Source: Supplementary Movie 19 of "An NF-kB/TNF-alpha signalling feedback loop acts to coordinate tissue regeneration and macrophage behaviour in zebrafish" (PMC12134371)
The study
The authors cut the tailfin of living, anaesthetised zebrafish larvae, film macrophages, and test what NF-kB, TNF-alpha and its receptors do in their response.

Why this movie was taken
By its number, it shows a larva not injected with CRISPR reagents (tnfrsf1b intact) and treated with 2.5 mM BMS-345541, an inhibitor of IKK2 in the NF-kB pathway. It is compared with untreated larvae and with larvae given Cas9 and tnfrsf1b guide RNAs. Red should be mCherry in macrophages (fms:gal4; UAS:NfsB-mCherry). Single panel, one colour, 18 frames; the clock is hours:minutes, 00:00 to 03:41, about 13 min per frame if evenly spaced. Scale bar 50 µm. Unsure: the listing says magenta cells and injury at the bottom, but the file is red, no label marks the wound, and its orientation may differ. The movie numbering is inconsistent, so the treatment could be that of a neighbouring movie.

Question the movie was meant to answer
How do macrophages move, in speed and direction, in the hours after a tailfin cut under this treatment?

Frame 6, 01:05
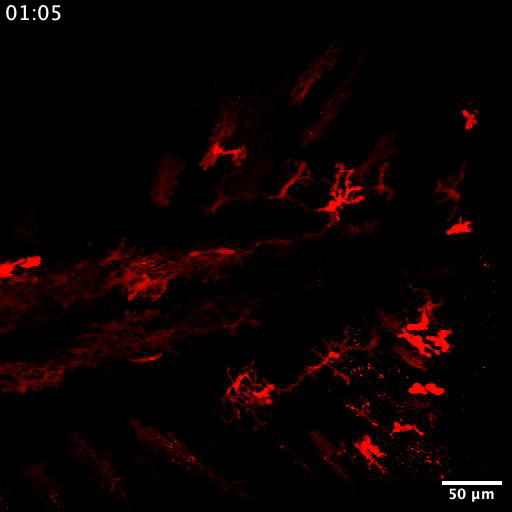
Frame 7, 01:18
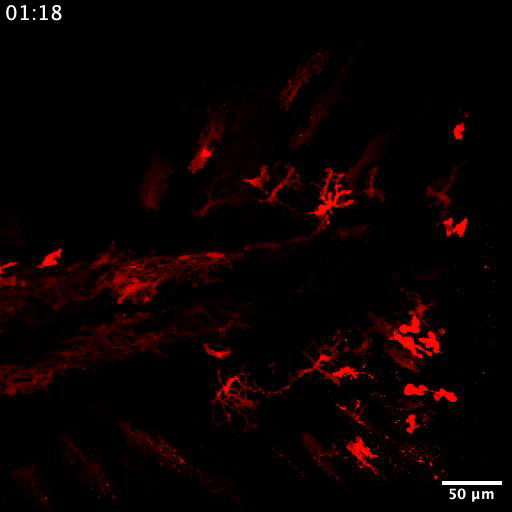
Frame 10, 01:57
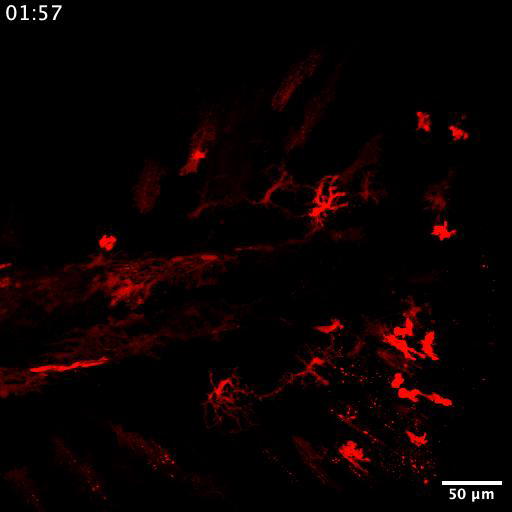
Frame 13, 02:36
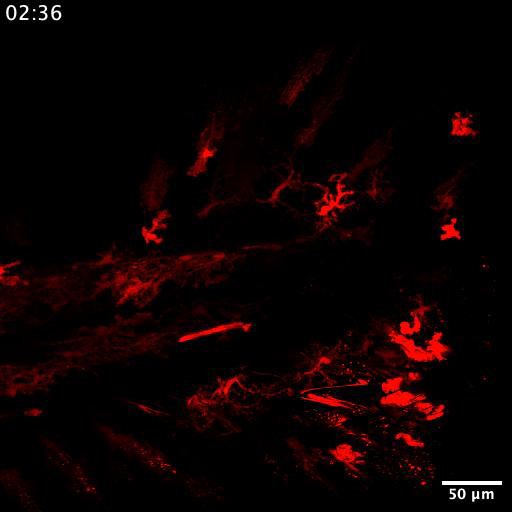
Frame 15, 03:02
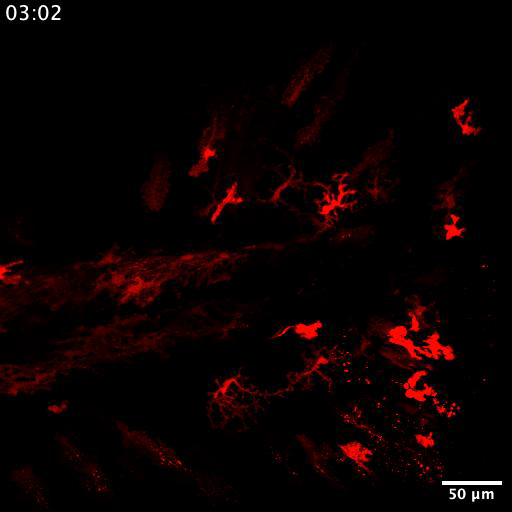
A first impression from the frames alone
Two macrophages about an hour apart use nearly the same narrow lane along the ventral trunk and leave it at about the same place. Seen: the crescent-shaped cell (01:05-02:10) and the later stretched cell (01:31-03:28) follow tracks that overlap to within roughly a cell width, then enter the same part of the cluster. The first cell is thin and curved in the lane and becomes a compact or forked cell near the exit. The second is a long rod in the lane, bends into an S and gathers into a compact body with a thin tail near the same spot. Inference: a fixed structure, such as a vessel with arrested flow, a perivascular sleeve or a muscle boundary, may confine and guide recruits and set their shape. A trail left by the first cell is an alternative. The notes discuss each cell but not the shared route.

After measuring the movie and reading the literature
Macrophages share a broad ventral route, not a lane
In one fish larva two immune cells move along the lower side of the cut tail to the same wound cluster, but after drift correction the first lies 7 to 20 µm from the second's path and crosses it, so they share a broad route and an end point and not a demonstrable narrow track.

The deciding tests, depth and a vessel or muscle marker, cannot be run on this one-colour projection, so what guides these cells is untested. Everything below concerns one pair in one larva.

Two macrophages do travel towards the wound along the ventral trunk, and both end at the proximal side of the same cluster. That they share nearly one narrow lane is not borne out. The later, rod-shaped cell, up to 75 µm long, slides at 2.65 µm/min with straightness 0.99 and repeats its own line to half a pixel, so a true lane would be visible. The earlier cell is within 9 µm of that line at 2 of 5 positions. At the other three it is 19.5 µm ventral, then 12 µm dorsal twice. The count is unchanged across thresholds, with local registration, or with none.

Some measurements go against me. The first cell is up to 15 µm across, and with a 13 µm tolerance 4 of 5 positions pass. It is also nearer the rod's line than six other early positions (12-38 µm), though a first-hour recruit is about as near (1 of 4 within 9 µm). Recruits are therefore somewhat gathered around this route. Its path is coarse too: two steps of about 67 µm per interval leave its identity at 01:05 open.

The source paper's Fig. 7A shows this same larva (landmarks within 2-8 px). It draws the first cell from about 01:18 and the first-hour recruit meeting at one cluster point, and no track was seen over the rod. The panel is labelled untreated wild type, while text and supplement assign Movie S19 to BMS-345541. The three cells measured move more like the treated averages in Table 10, so the treatment stays unresolved and nothing here should be credited to or denied the inhibitor.

My reading, at 0.7, is a broad ventral corridor with convergence on one cluster, and a single cell on a narrow line. One structure guiding both cells stays possible at 0.2; trail following is unlikely. The pairwise test was not run in the four other movies opened; trunk-edge bands of recruits are visible by eye in S17 and S18.

The nearest known result is PMC7604347: after tail transection, macrophages and neutrophils crawl along the outside of vessels. Shape switching is in PMC8115330. Nothing demonstrated here goes beyond them. The useful by-product is the conflict between movie number and figure label.

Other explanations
1) One vessel, sleeve or tissue boundary guides both cells (0.2). For: rod shape; cell 1 closer to the line than six other positions; vessels are documented routes. Against: offsets of 12-20 µm on opposite sides; no marker, no depth, so untested.
2) Trail left by the first cell (0.03). Against: the rod does not retrace cell 1 and enters from the left edge, where cell 1 was not seen.
3) Cell 1 is mis-linked at frames 6-7 (about 0.3, compatible with the main reading or with rival 1). For: 66 µm jump; the authors' matching track begins at about the frame 7 position. Against: no other candidate on that line was found. If frame 6 is dropped, 1 of 4 positions is within 9 µm.
4) Drift creates the offset (under 0.05). Against: global and local registration and no registration all give 2 of 5.

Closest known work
PMC7604347 (opened), the nearest: after tail transection in larval zebrafish, macrophages and neutrophils crawl on the outer surface of vessels, mainly the caudal vein. Same: preferred anatomical routes to a tail wound. Differs: vessel reporters, counted several somites from the cut, no pairwise lane test. Left as new here: nothing demonstrated; only one rod-shaped cell on a straight unmarked line near the cut.
PMC8115330 (opened): macrophages switch among round, amoeboid, star-like and elongated shapes. Same: shape change. Differs: AGM region, no shared path.
PMC12140350 (abstract only): pioneer cells under confinement in microchannels; a lead, not a test.

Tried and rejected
Drift as cause: rejected, three registrations agree. Trail following: second path does not retrace the first. Length filter for rods in S17, S18, S20: none in S20, hits in S17 and S18 not validated, so not counted. My earlier wording that the movie is most likely control is withdrawn, as is the claim that the pair is no closer than other recruits generally. The printed 100 µm bar of Fig. 7A measures about 78 µm by the movie's bar after hand fitting; cause unknown.

